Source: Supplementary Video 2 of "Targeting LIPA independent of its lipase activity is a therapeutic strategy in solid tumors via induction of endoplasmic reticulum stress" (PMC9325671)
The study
The authors made a series of small oligobenzamide molecules and test one of them, ERX-41, on triple-negative breast cancer cells and on normal human mammary epithelial cells (HMECs), asking what it does to the cells and how.

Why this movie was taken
It is the normal-cell part of a live-imaging cell death assay; a companion video shows a breast cancer line. The cells are HMECs in culture, given vehicle or ERX-41 (1 µM in the matching cancer-cell experiment; the dose is not stated for this file). Grey is the transmitted-light image of the cells. Green is SYTOX Green, a dye added about 15 min before imaging that stains the nucleic acid of cells with a broken membrane, so it marks dead cells. Automated wide-field microscope. The printed clock runs from 0:00:00 to 30:00:00 (hours). Scale bar 1000 µm. The caption names both treatments, but no treatment label is visible in the first and last frames; the two may be shown one after the other, with the clock restarting, which is unsure.

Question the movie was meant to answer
Does the number of dead (green) HMECs change over 30 h, and does it differ between vehicle and ERX-41?

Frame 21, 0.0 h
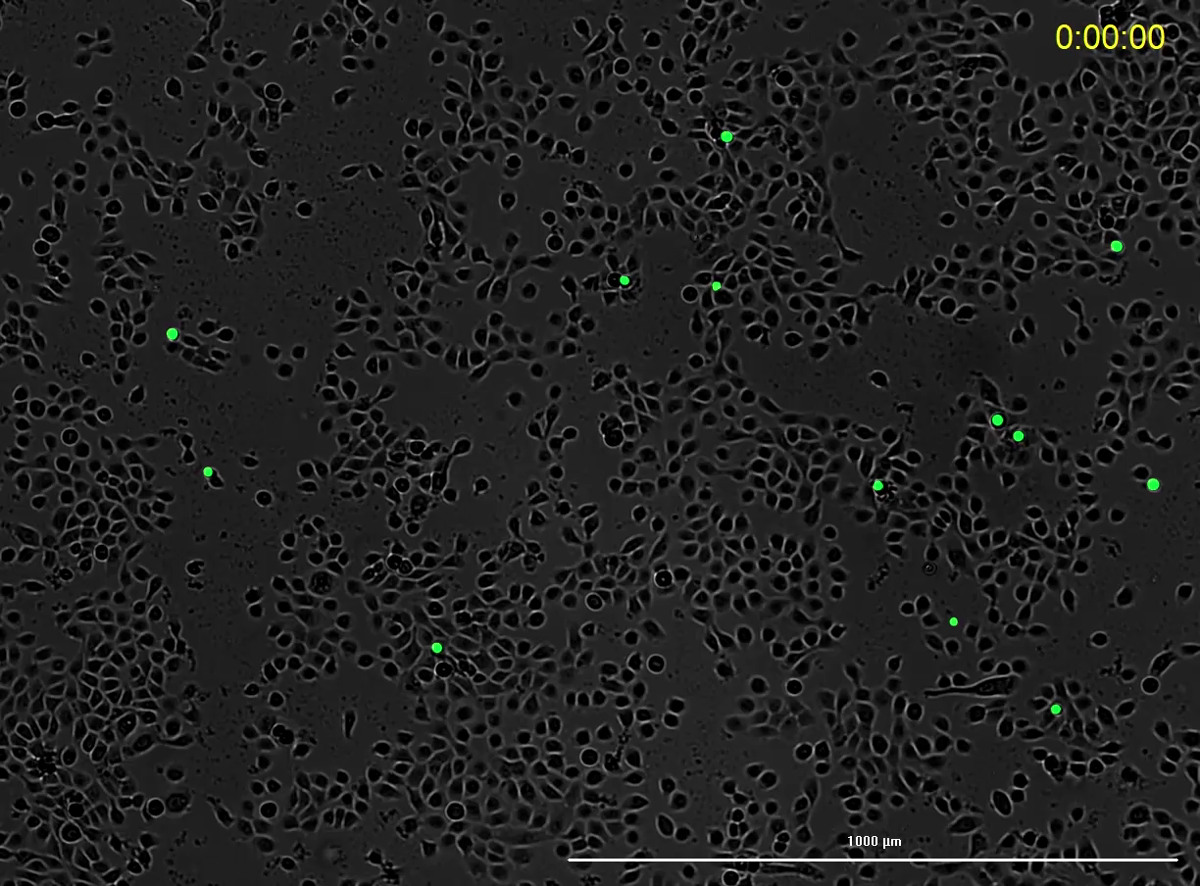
Human mammary epithelial cells normally attach to the substrate, spread, crawl and divide, and they join neighbours into a cobblestone sheet. Each living cell depends on an intact plasma membrane, which keeps its ion gradients and also keeps SYTOX Green out. Once that membrane fails, the dye enters and fluoresces strongly on nucleic acid, so a SYTOX-positive nucleus marks a cell already lost. The signal reports the end of death, not its route: primary necrosis and late apoptosis would look alike. The experiment asks whether ERX-41 pushes these normal cells to that endpoint beyond the background loss seen with vehicle.

At the start the culture is overwhelmingly viable. Only 13 compact SYTOX-positive nuclei lie scattered among more than a thousand cells that exclude the dye, so about 1% are dead, probably from handling or routine turnover. The cells form subconfluent islands, packed edge to edge in places and separated by bare substrate they could still fill by migrating or dividing. Many are polygonal or spindle-shaped, hence attached and spread; others are round with bright rims, which could mean mitosis, incomplete spreading or early detachment. The file's opening card names vehicle, so this is the starting point of the control run.

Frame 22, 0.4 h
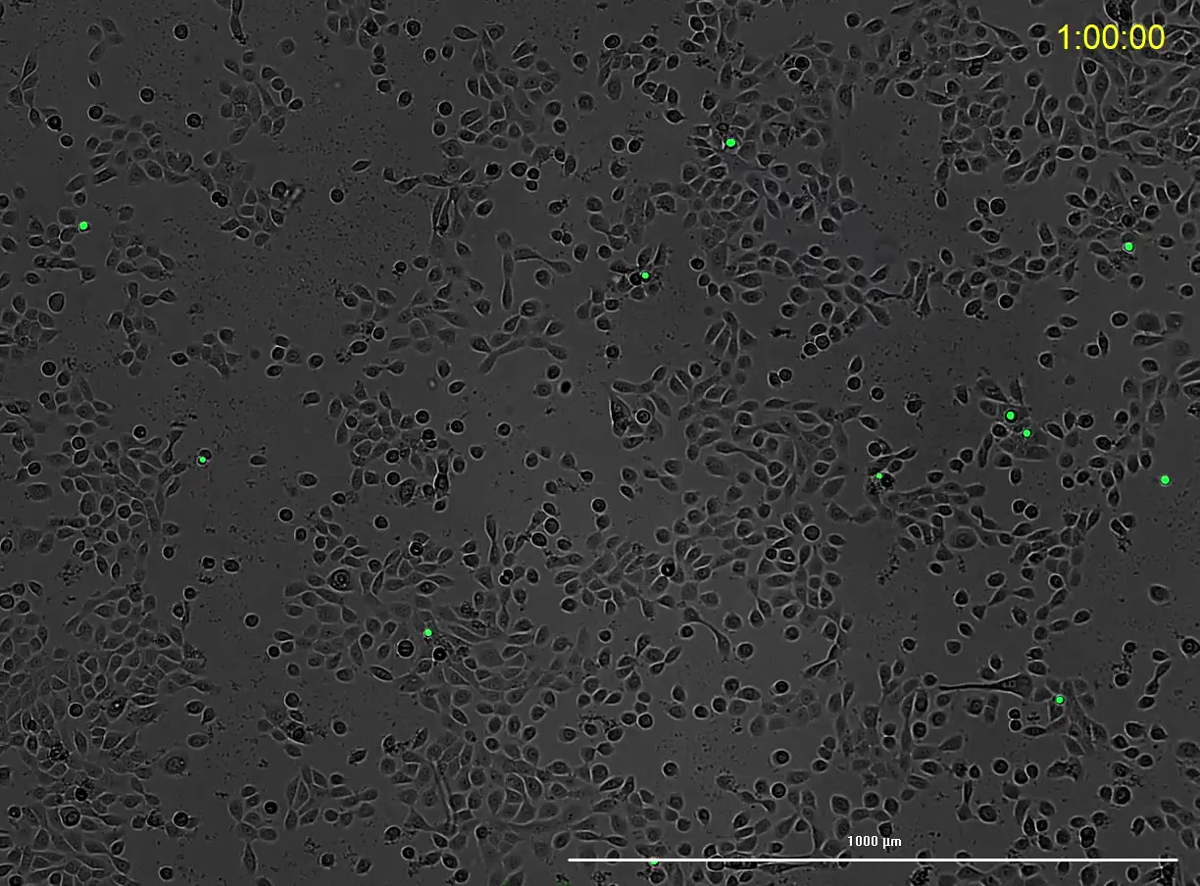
By the printed clock an hour has passed, and the vehicle-treated HMECs have kept their membranes intact: 12 SYTOX-positive nuclei are in view, against 13 before, so there is no early wave of lysis. Most are the same dead cells, including the adjacent pair in the small island and the one beside the debris clump. Three others are no longer where they were, one nucleus comes into view at the field margin, and one appears beside a sparse island. That last one may be an earlier corpse that slid some 200 µm across bare substrate rather than a new death. Dead cells hold the substrate weakly, so missing ones have probably drifted or floated off; the count therefore reports corpses still present, not cumulative deaths.

The living cells are remodelling. Many in the islands look broader and flatter, with nuclei now discernible, and others have elongated, as expected if actin-driven protrusion and new adhesions are spreading them. A focus shift probably adds to this look. Many rounded cells still exclude SYTOX, so rounding here does not yet mean death.

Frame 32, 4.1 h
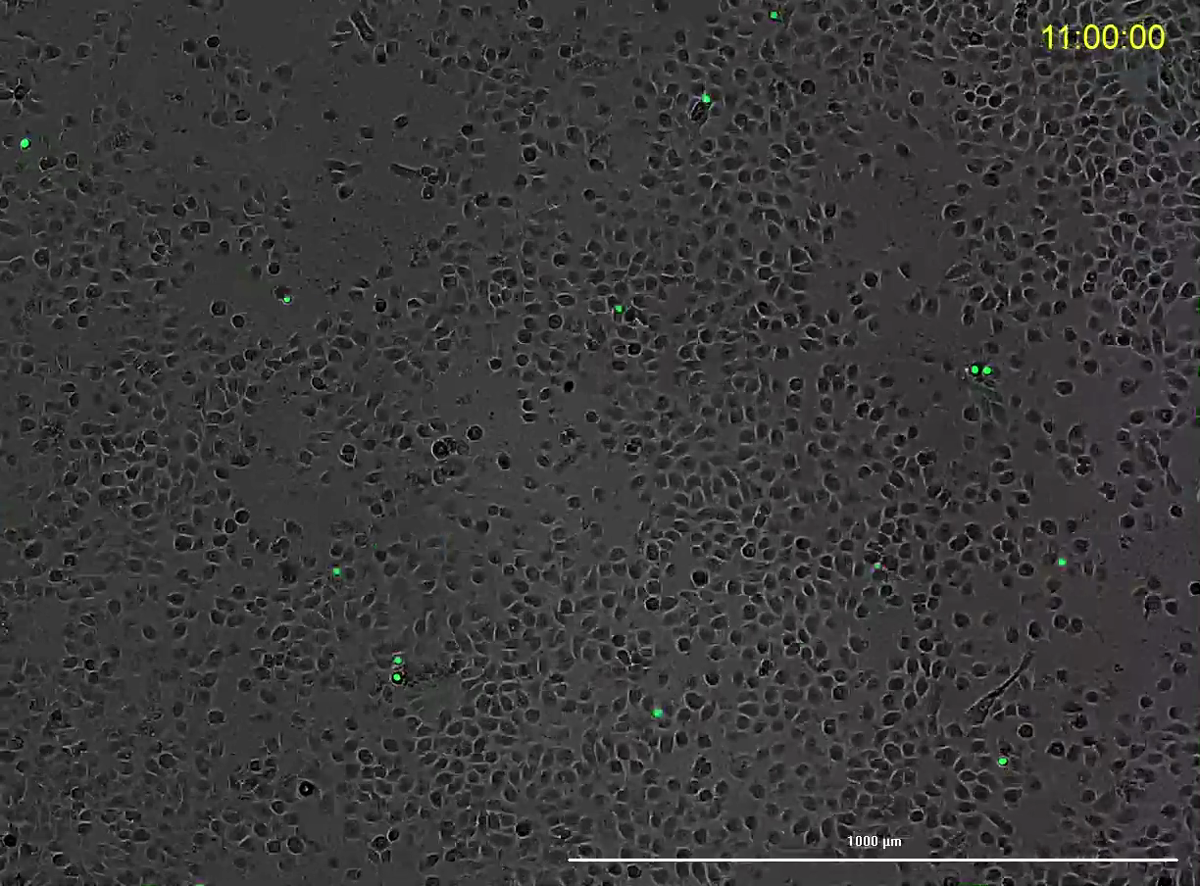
Over these ten clock hours the HMECs behave like a healthy epithelium building a sheet: they crawl into the bare substrate and join neighbours, so separate islands gradually merge into a more continuous, cobblestone-like layer. Remaining gaps have shrunk. Spreading and migration probably do most of this through actin protrusion and new cell–cell junctions; divisions may contribute, as the field looks more crowded. One long spindle cell pulls in its extension, swings round and elongates along a new axis, showing that its cytoskeleton is active.

Death stays at background: SYTOX-positive nuclei number about 12 to 17, highest near 8 h, and about 14 now. A few new corpses appear and others vanish, while the adjacent pair persists but has moved, probably carried by crawling neighbours. With more living cells, the dead fraction has not clearly risen. Many cells still look round without taking up dye, which favours mitosis or incomplete spreading over imminent death. This is the vehicle run, so it shows how HMECs build their sheet without ERX-41.

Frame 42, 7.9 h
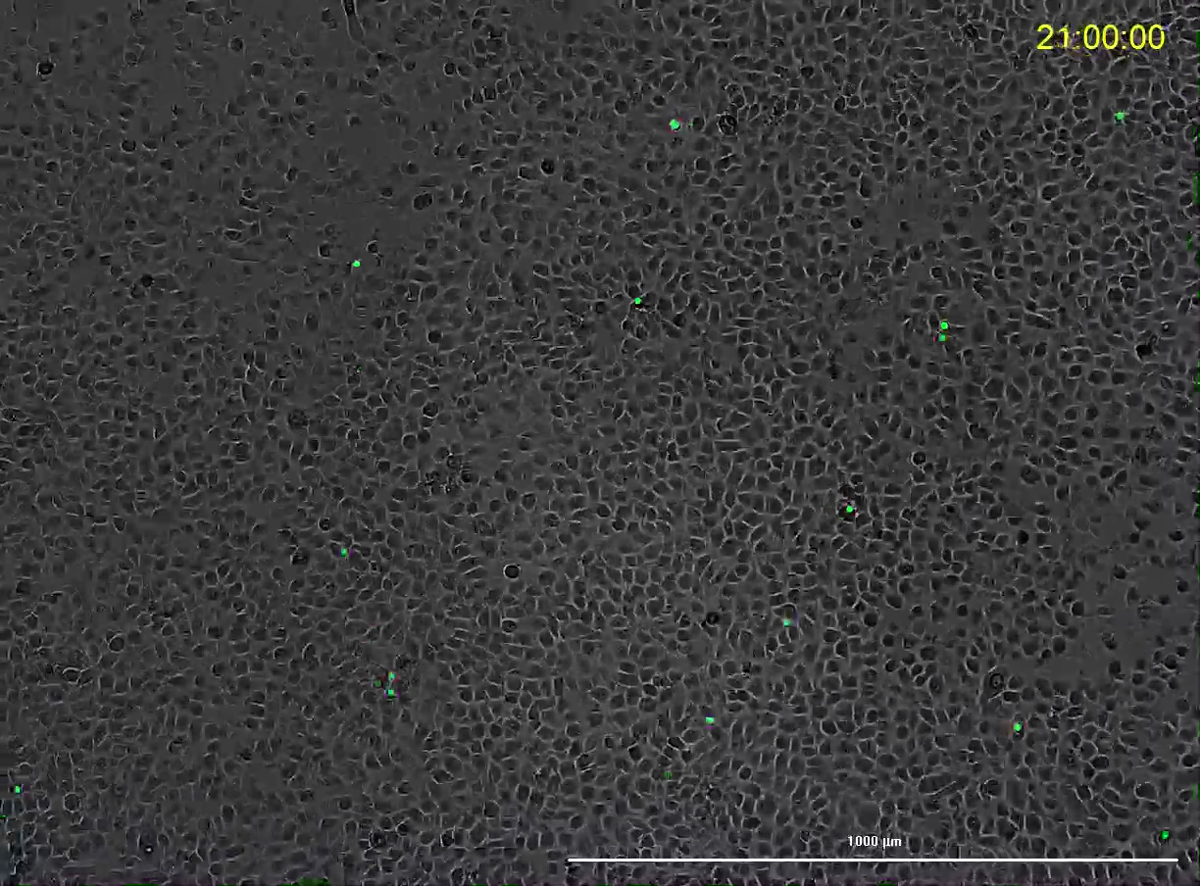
The HMECs have nearly completed their epithelial sheet: over ten clock hours they fill most of the remaining bare substrate and pack into a polygonal cobblestone, with only thin patches left. Spreading alone would leave fewer, broader cells. Instead the field holds visibly more, closely packed cells, which strengthens the case for proliferation, though migration from outside the field could add some.

Far fewer cells are now round and dark, without a matching rise in SYTOX-positive nuclei. Most of the earlier round cells therefore probably flattened or finished dividing rather than died, although focus affects this look. The long spindle cell shortens to a compact, tapered cell as neighbours pack around it.

SYTOX-positive nuclei number about 15, against 14 before, so the dead fraction has probably fallen as living cells increased. The adjacent dead pair turns and shifts, consistent with being pushed by moving neighbours. Vehicle-treated HMECs thus undergo no widespread membrane rupture and nearly close their monolayer by 21 h.

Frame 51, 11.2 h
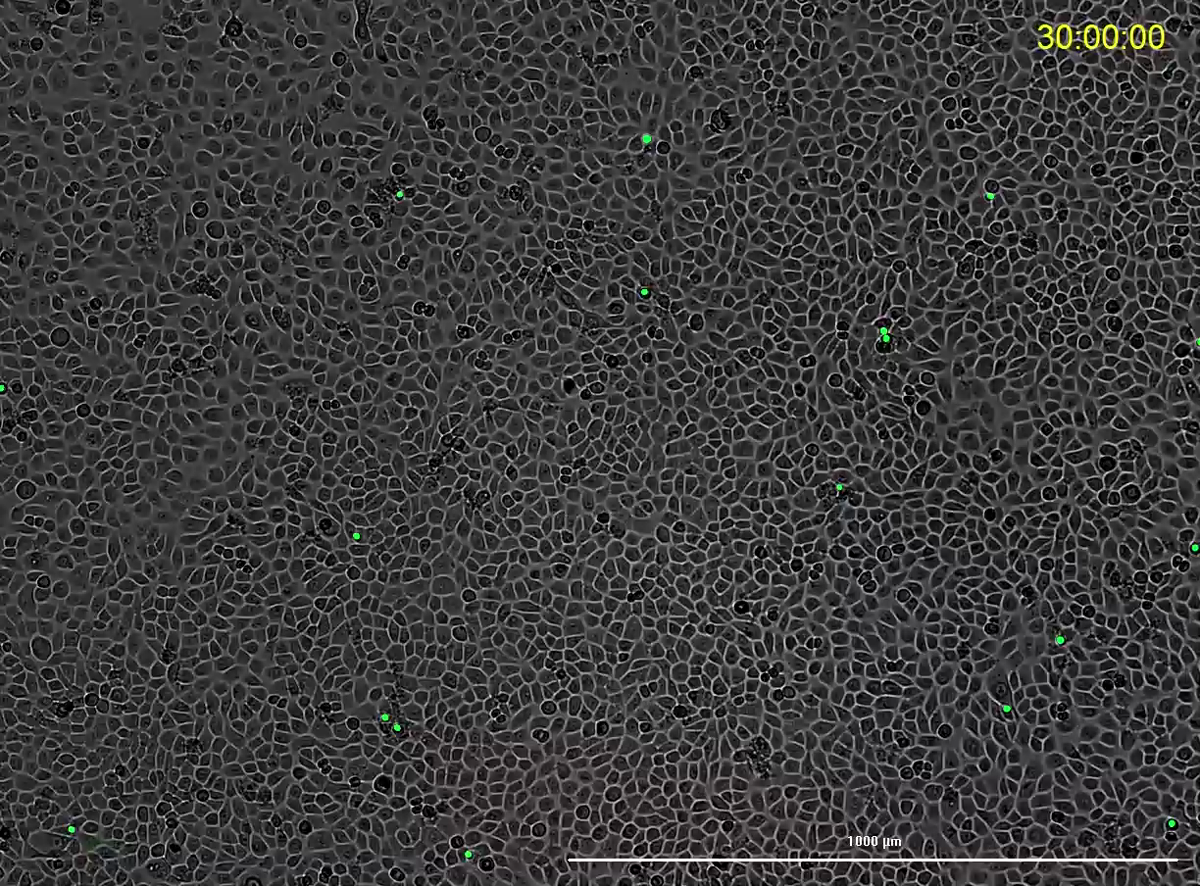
The HMECs complete their monolayer and keep packing it: by the 30 h clock mark they have filled the last thin patches and meet as a nearly continuous cobblestone. Sharper focus exaggerates the outlines, but many small, round, often paired cells now sit within the sheet and exclude SYTOX. Paired daughters after mitosis would fit; crowding or early extrusion could explain others.

Dead cells still move. Most shift only tens of micrometres to about 150 µm, but two travel the same route one behind the other, one covering about 650 µm and the other about 550 µm before leaving the field. A local stream of neighbours may carry them, yet hourly frames do not show living cells moving that far, so weakly attached corpses sliding over the surface is an equal possibility.

SYTOX-positive nuclei number about 18, against 15. At least one cell newly lost its membrane early in the interval, but three of the 18 sit at the field edge and may have drifted in. Among probably several thousand cells, well under 1% are dead. Vehicle-treated HMECs therefore survive and grow for 30 h, which sets the background against which ERX-41 can be judged.

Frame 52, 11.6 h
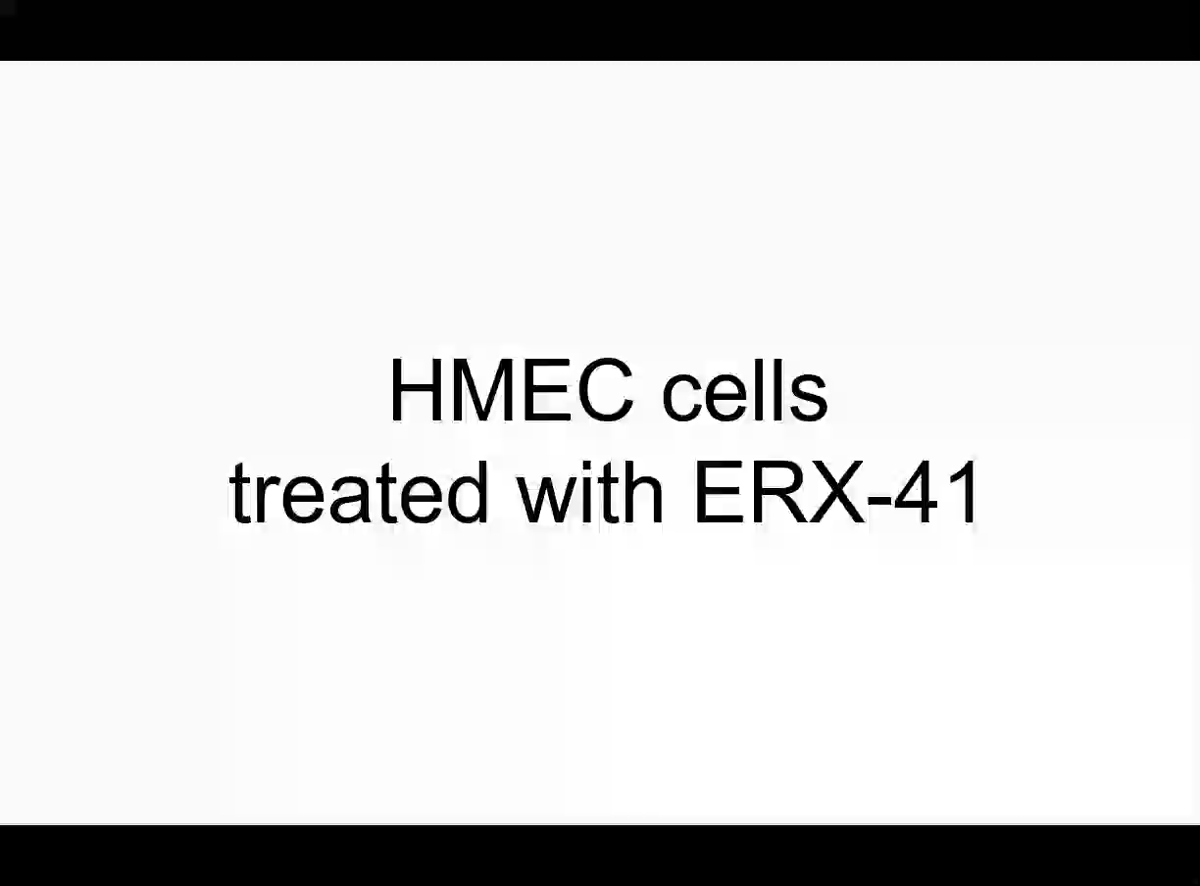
No HMECs are visible here, so nothing can be said about their biology over this interval. A caption naming ERX-41 replaces the field, which means the labelled 11.6 h is not culture time. It closes the vehicle run named on the opening card and introduces a separate treated one.

The first run gives the baseline: vehicle-treated HMECs spread, probably divided and closed their sheet by 30 h, with SYTOX-positive nuclei going only from about 13 to 18. If ERX-41 harms these cells, SYTOX-positive nuclei should rise beyond this, or the sheet should fail to close. Other work reports that ERX-41 binds lysosomal acid lipase (LIPA) and provokes endoplasmic reticulum stress and apoptosis in cancer cells, while normal cells, with low basal stress, are said to tolerate it [PMC10854701]. In inflammatory breast cancer cells the stress response builds over 3–8 h [PMC13023744], so death by that route would probably take longer, and an early count alone would not show that HMECs are spared.

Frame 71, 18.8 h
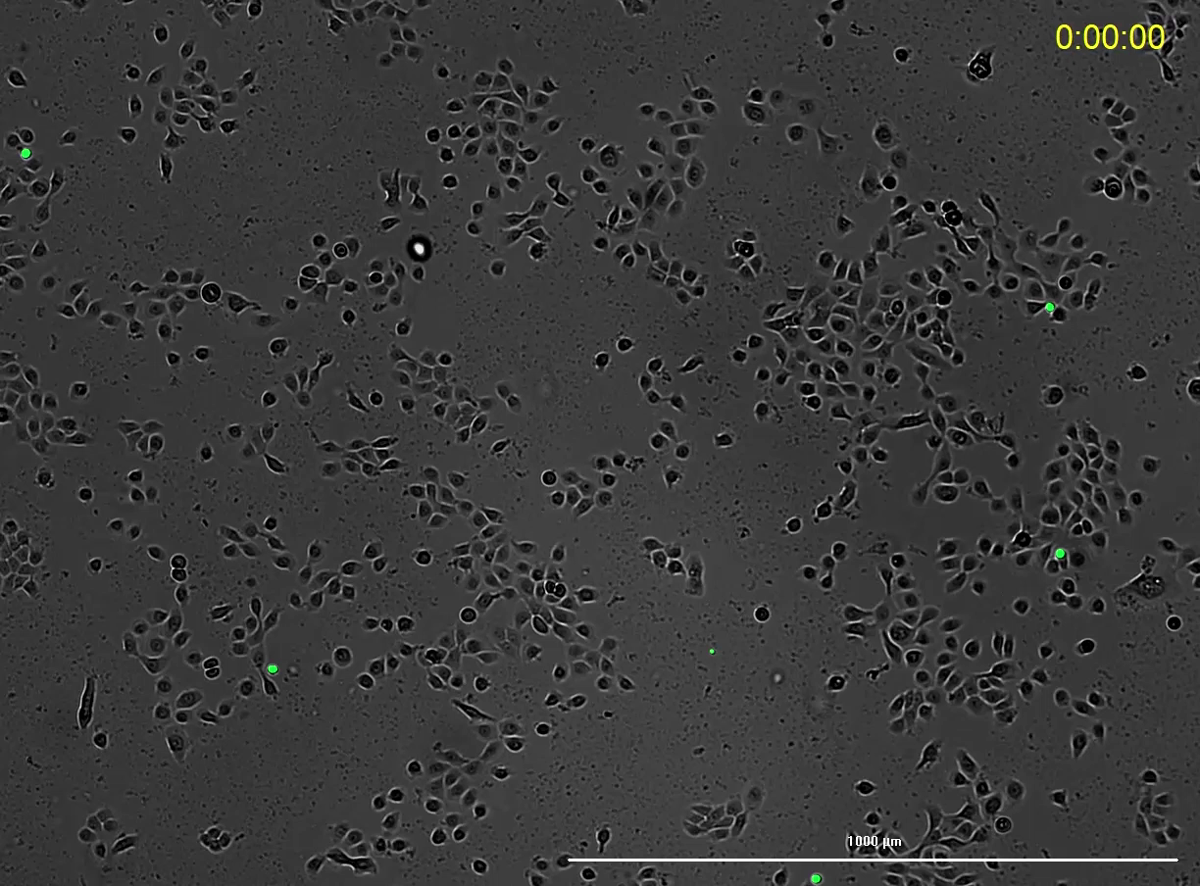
A second HMEC culture, introduced by the ERX-41 caption, begins with its clock reset to zero, and nearly all its cells still have intact membranes. Five compact SYTOX-positive nuclei, plus a speck too small to be a whole nucleus, lie among several hundred cells that exclude the dye. That is about 1% dead or less, much like the start of the vehicle run. The reset clock and different field confirm a separate run.

The living cells form loose islands, with many polygonal or spindle-shaped and therefore attached and spread. Others are round and dye-free, as they were in the first run, so their rounding is not evidence of toxicity.

This culture looks sparser than the first at its own start, probably from uneven seeding. It has more substrate to fill, so slower closure alone would not implicate ERX-41; dead fraction and growth relative to its own start are fairer tests. Time since dosing is not shown, so this is a baseline, not evidence of sparing.

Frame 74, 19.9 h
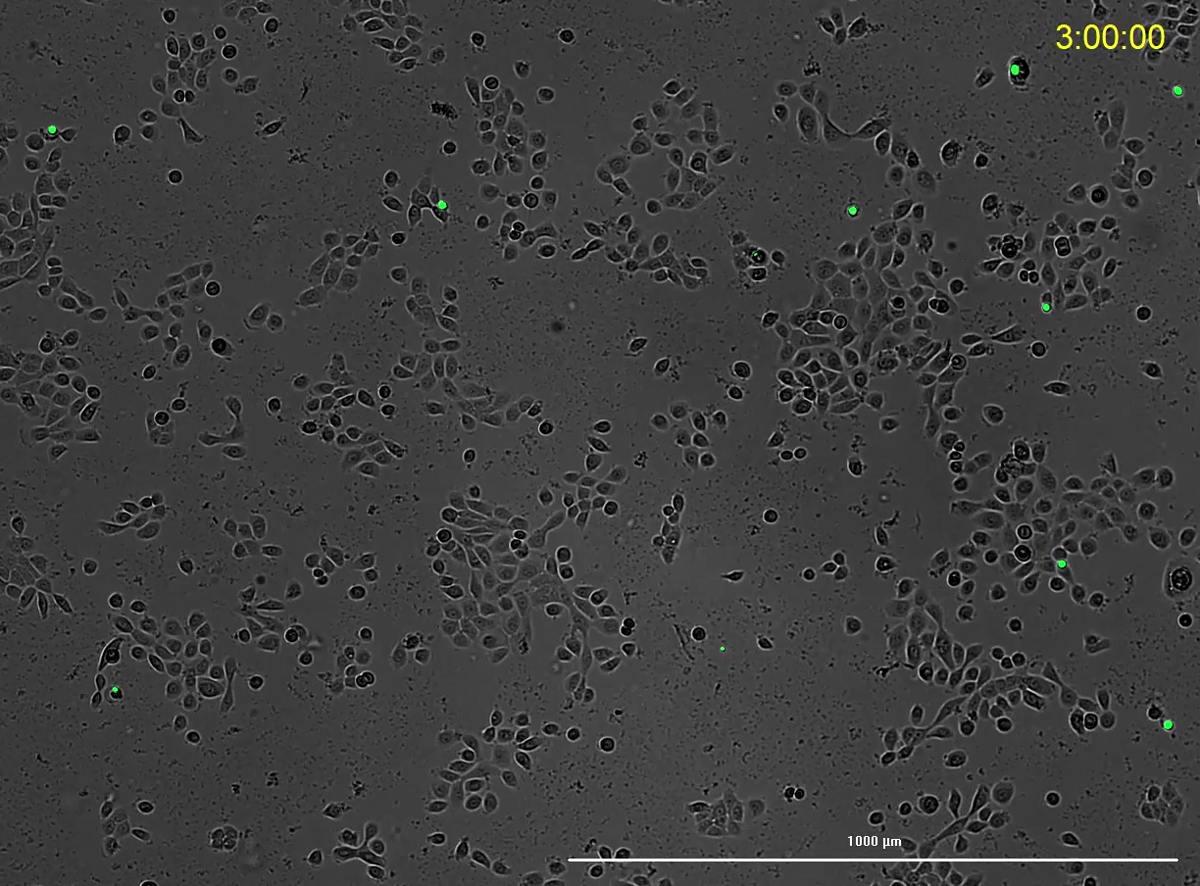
In the ERX-41 run, nearly all HMECs keep intact membranes while they spread and crawl. Over three clock hours scattered cells and small groups gather into tighter islands with broad, flat members, so adhesion and actin-driven motility still work early in the exposure. The gaps between islands remain wide.

SYTOX-positive nuclei rise from five to nine, mostly between 1 and 2 h, but few of these are demonstrable deaths here. By 1 h a SYTOX-positive nucleus sits at one side of a large, granular cell that was dye-free at the start. That cell keeps changing shape, from triangular to spindle to round, so it may be a living cell with a corpse stuck to it or being engulfed, rather than a cell that has lysed. Others appear near the field edge or lie loosely on the substrate; two early corpses have gone, and one seen at 2 h is missing at 3 h, so drift and detachment affect the count. About 1–2% are dead, too few to separate toxicity from ordinary turnover. Another large cell rounds up and becomes lumpy yet stays dye-free: stressed, perhaps, but not lysed.

